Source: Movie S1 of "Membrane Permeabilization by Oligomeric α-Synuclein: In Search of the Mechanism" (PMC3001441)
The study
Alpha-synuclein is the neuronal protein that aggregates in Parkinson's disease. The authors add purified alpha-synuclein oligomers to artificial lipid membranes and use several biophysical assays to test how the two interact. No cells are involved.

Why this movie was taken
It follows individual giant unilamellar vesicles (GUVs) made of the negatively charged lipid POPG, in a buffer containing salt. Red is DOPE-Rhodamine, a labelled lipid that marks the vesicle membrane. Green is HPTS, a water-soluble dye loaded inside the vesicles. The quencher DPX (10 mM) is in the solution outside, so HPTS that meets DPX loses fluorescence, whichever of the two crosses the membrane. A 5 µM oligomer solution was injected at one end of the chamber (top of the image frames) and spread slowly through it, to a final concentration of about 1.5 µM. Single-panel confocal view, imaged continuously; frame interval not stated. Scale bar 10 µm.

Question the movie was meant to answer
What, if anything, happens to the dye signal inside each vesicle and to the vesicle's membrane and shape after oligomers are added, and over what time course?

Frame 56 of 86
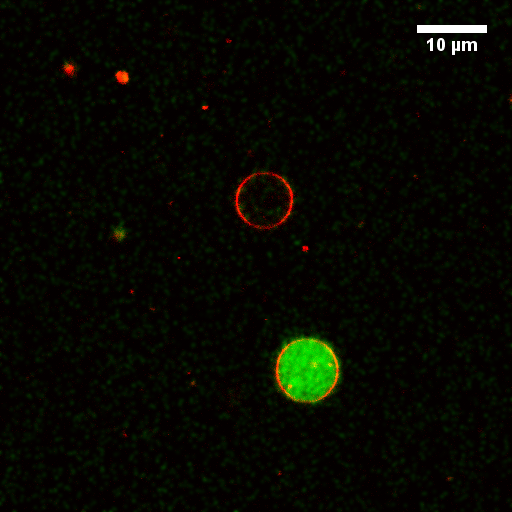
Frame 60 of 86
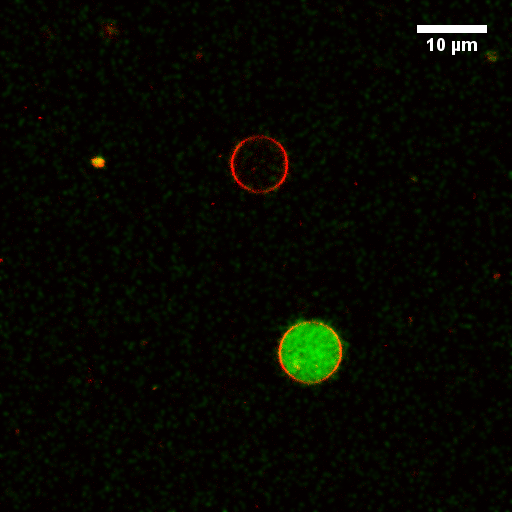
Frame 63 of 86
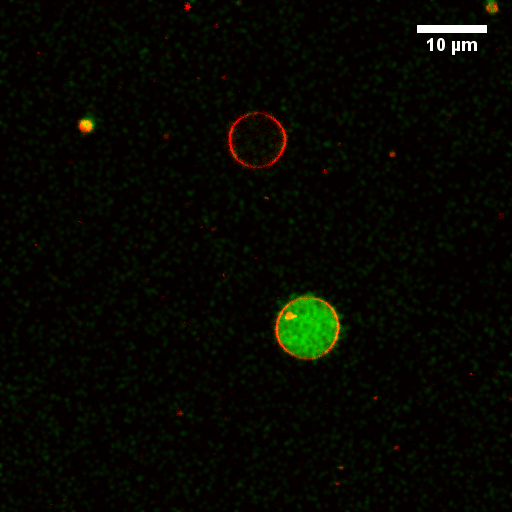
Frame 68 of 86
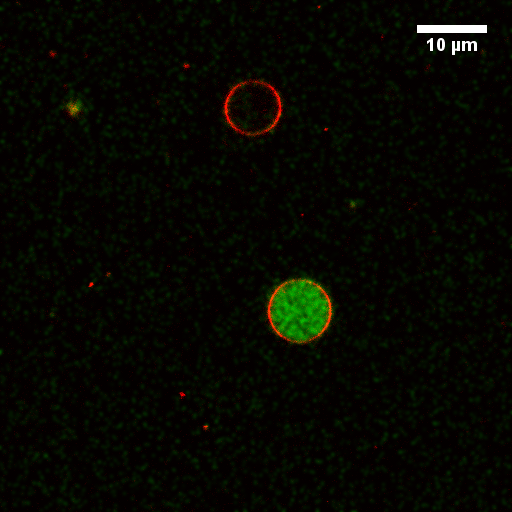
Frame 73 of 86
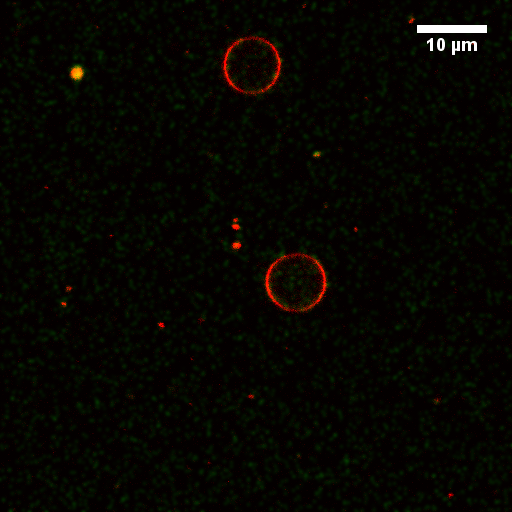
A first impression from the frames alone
Each membrane switches from a trickle to a burst: in frame 69 the scan appears to catch the collapse inside a single frame. Seen: the second vesicle loses about a quarter of its HPTS over frames 63-68. In frame 69 the lumen is still fairly bright on the injection-facing side and much dimmer on the far side, with the step running evenly from flank to flank. By frame 71 it is nearly dark inside a continuous rhodamine rim. The first vesicle goes from dimmed (42) to nearly dark (44). Known: a small dye mixes across 9 µm far faster than the slow phase, so a lasting gradient is unlikely. Collisional or static quenching also drops fluorescence most steeply at the first DPX entry, so a constant leak should look fast then slow, the reverse of what is seen. Inference: if lines are scanned from the injection side downward, a fall of more than half over about 4.5 µm of a roughly 73 µm field takes about 6% of a frame. That implies a loss rate of order 100 times or more that of the preceding slow phase. This is hard to reconcile with steady addition of identical small pores, and suggests a cooperative defect or a transient large pore.

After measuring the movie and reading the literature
Slow vesicle leak gives way to sudden failure
In the two lipid vesicles that could be followed after alpha-synuclein oligomers arrived, the dye inside dimmed slowly for several seconds and was then almost completely quenched within about one 0.67 s frame; in one of the two, the scan happened to catch the start of the failure, sharp to roughly ten milliseconds.

What cannot be tested comes first: there is one movie, no oligomer-free control and no second dye size, so cause and mechanism stay open. Two vesicles could be followed.

The vesicles hold a green dye that darkens on meeting DPX, which is kept outside. The first reader saw slow dimming, then a collapse caught within frame 69. The observation holds. In 2 of 2 vesicles the signal falls slowly for seconds, then is nearly lost within about one frame: the first goes from 143 to 30 between frames 42 and 43, the second from 130 to 16 over frames 68-70. In 1 of 2, frame 69 is split, with a 12-row fall of 0.65 against at most 0.28 in 30 earlier frames.

The split is best read as time. Small objects are stretched sideways, and the first vesicle's aspect ratio varies with its vertical speed as a top-down scan predicts, although one related shear measure was inconclusive. Figure 2 matches frames 42-44 and gives 0.67 s per frame, so at most about 1.3 ms per line. The failure therefore starts within about ten lines. The edge is tilted about ten degrees, with the left side dark slightly first, so brief entry from one side is possible.

Using the paper's quenching law, entry becomes 650-1010 times faster at that row, for every constant, background and display gamma tried. For the first vesicle the jump is at least about 100-fold, as a frame average; its frame 43 lacks the gradient that the second vesicle's rate would suggest. Steady addition of small pores is unlikely. A single large hole is not shown, and the imaged rim has no new gap.

Both vesicles brighten by 15-19% before dimming. This may reflect pH or salt entering the sucrose lumen, and it warns that the slow phase may not be pure leak.

I first thought both vesicles also swelled by about 1% before failing. A null test spoke against this: the first vesicle drifts by more in a quiet stretch. Osmotic bursting is therefore only a possibility.

The paper reports fast, all-or-none loss and large defects, and pictures one vesicle; it does not quantify the slow phase or mention the split frame or brightening in the passages read. Two-step failure is known for nystatin on giant vesicles (PMC5082891). What is left as new is a sharp kinetic switch for alpha-synuclein oligomers in two vesicles, one of them time-resolved.

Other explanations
1. Real spatial gradient across the lumen (about 0.07). For: edge tilted about 10 degrees, left side darker first, side-to-side slope about 2.5 SD. Against: edge nearly row-aligned, no gradient left in frame 70, and a small dye should mix across the vesicle in about 5 ms (inference). A brief left-side entry on top of the scan effect is not excluded.
2. Smoothly accelerating leak plus nonlinear quenching (about 0.05). For: the slow phase does accelerate over 63-68. Against: inverted rates still jump 650-1010-fold at one row (v2) and at least about 100-fold (v1). For v1, sub-frame smoothness is untested; its frame 43 lacks the within-frame gradient the v2 time constant would suggest.
3. Motion, focus, splice or display artefact (about 0.03). Against: no repeated frames, rim present, ratio robust to gamma. Not checked: instrument metadata.
4. For the cause of the switch: oligomer coverage reaching a threshold, osmotic or tension failure, light damage from continuous scanning, or general instability of POPG to protein. The movie separates none of them.

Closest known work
Nearest: PMC3001441 (source, opened): fast, all-or-none loss and large defects. Left as new: that the fast loss follows a measurable slow phase (2 of 2), a within-frame onset and rate ratio (1 of 2), and early brightening (2 of 2).
PMC5082891 (opened): nystatin on giant sucrose-filled vesicles; small pores first, then swelling and transient tension pores or rupture that empty them. Same kind of two-step failure; different agent, readout and a shown osmotic cause.
PMC4197780 (opened): osmotic swell-burst cycles with pores of about 1 s; no protein.
PMC12415194 (opened): area stress and transient pores, graded to all-or-none; bulk LUVs and simulation.
PMC11292251 (opened): peptide R9 on GUVs, sudden onset then gradual leak, size unchanged.
PMC7902056, PMC9692774 (opened): minutes-scale lag then steady dye entry.
PMC3631201 (opened): leakage with fusion, not time-resolved. PMC9791135 (opened): bulk calcein release by alpha-synuclein oligomers. PMC11238581 (opened): oligomers that do not leak DOPS vesicles. PMC3411845 (abstract only): discrete stepwise channels.

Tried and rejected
Went against my first draft: the swelling-then-burst claim. Although two radius measures agreed, v1 drifts -0.45 px when nothing happens, exceeding the 0.3 px signal, and its growth is mostly earlier, so I withdrew it as a finding. Not supporting a shared focus drift: v1 and v2 radii correlate at -0.33 over frames 44-68 (n 25), but individual height changes remain possible. Lumen bleed-through does not bias the outer-edge measure in a synthetic ring. v2's shrinkage after collapse is larger (0.5 px at once, about 1 px by 72-74) but is seen in 1 vesicle and overlaps a dip in v1.
Rejected: uneven illumination or bleaching as the cause of slow dimming (v1 193 at y=271 in frame 1, 194 at y=470 in frame 5); single-rate dye efflux alone and equal efflux plus influx (costs 3068 and 2435 vs 562; background errors affect frame 70); a rim gap in the imaged plane. Not found: the expected gradient in v1 frame 43. First v2 track failed, replaced. Ten searches used.

